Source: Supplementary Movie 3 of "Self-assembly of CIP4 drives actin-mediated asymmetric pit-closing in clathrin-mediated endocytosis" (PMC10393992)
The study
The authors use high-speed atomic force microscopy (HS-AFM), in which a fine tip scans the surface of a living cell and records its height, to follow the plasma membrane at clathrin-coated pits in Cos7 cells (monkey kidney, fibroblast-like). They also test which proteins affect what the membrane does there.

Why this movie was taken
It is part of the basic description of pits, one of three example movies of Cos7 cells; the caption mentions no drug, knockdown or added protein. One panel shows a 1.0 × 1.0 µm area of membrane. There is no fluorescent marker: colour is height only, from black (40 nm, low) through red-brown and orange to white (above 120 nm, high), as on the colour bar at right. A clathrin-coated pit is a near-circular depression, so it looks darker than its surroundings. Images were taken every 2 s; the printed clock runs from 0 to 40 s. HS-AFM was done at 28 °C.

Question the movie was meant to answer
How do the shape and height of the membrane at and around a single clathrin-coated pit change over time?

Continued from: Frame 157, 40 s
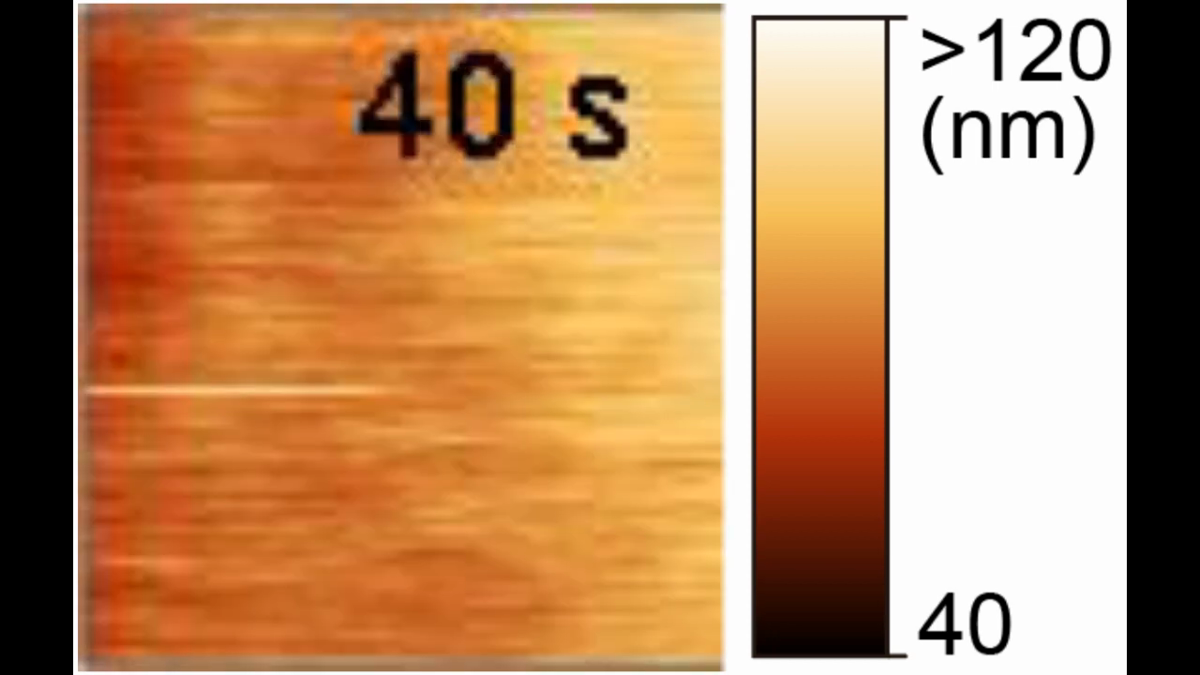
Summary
In clathrin-mediated endocytosis, clathrin and adaptors hold a membrane patch curved inward, BAR proteins and actin help shape and close it, and dynamin cuts the vesicle free. None of these proteins is labelled here; the tip follows only the outer membrane.

The pit was already open at 0 s, with a mouth just under 200 nm across and a floor about 25 nm below its surroundings. It read 8–10 nm deeper by 2 s, and its deep core was broader by 8 s. From 2 to 34 s its depth varied between about 28 and 36 nm without a lasting trend, while the mouth stayed near 200 nm. From 30 to 36 s it shrank modestly, ending about 25 nm deep. By 38 s the opening was gone, and it had not returned at 40 s. Most probably the cell sealed the mouth within about one 2 s interval. The pit's formation was not recorded, and vesicle release cannot be confirmed. The pit travelled several hundred nanometres; part may be drift, but the last large step, after 34 s, was not shared by the membrane nearby.

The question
The movie answers this partly. It shows clearly that a pit can stay open with a nearly constant mouth for at least 36 s (0, 8, 20 and 32 s) and then disappear abruptly (36 to 38 s, still absent at 40 s). Depth changes are less certain: the early deepening, the later swings and the final shallowing are each under about 10 nm, and tip access could produce them. The surrounding membrane kept its gentle slope and raised no lasting swelling at the rim; the high streaks at 14 and 32 s and the patch at 18 s look like scan disturbances. The closure differs from the paper's other two examples: in one, a swelling up to about 45 nm high covers the pit from one side and lasts over 20 s; in the other, the opening shrinks by roughly 40% over some 16 s. The authors list this one as undetermined, which fits: no intermediate was caught, and 2 s sampling could miss a brief one.

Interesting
First, the pit went from about 25 nm deep to level within 2 s, with only modest shrinkage before. Rapid neck constriction, coat collapse or a small, brief cap could each do this. I am fairly sure of the abruptness, but not of the mechanism. Absence of swelling does not rule out actin: in other work, pits closed without swelling where basal actin was high [PMC5953504]. Faster scanning with fluorescent clathrin and dynamin, plus Arp2/3 or dynamin inhibition, could separate these. Imaging for longer would also test permanence, because reopening elsewhere came after 10–70 s [PMC5953504].

Second, the depth swung reversibly by several nanometres while the mouth barely changed. The coat may flex under changing membrane tension or cortical force, but tip tracking is at least as likely, so confidence is low. Repeated line scans across one pit, compared with a rigid pit of similar size and with osmotically altered cells, would help.

Third, the pit moved almost 100 nm between 34 and 36 s, just before it vanished, while the higher membrane nearby stayed in place. Lateral force from the cortex might act on a pit about to close, or a coat might be freer to move late in its life; I am moderately confident of the movement and very unsure of any link to closure. Many closures aligned in time, with fixed landmarks and labelled actin, would show whether this recurs.

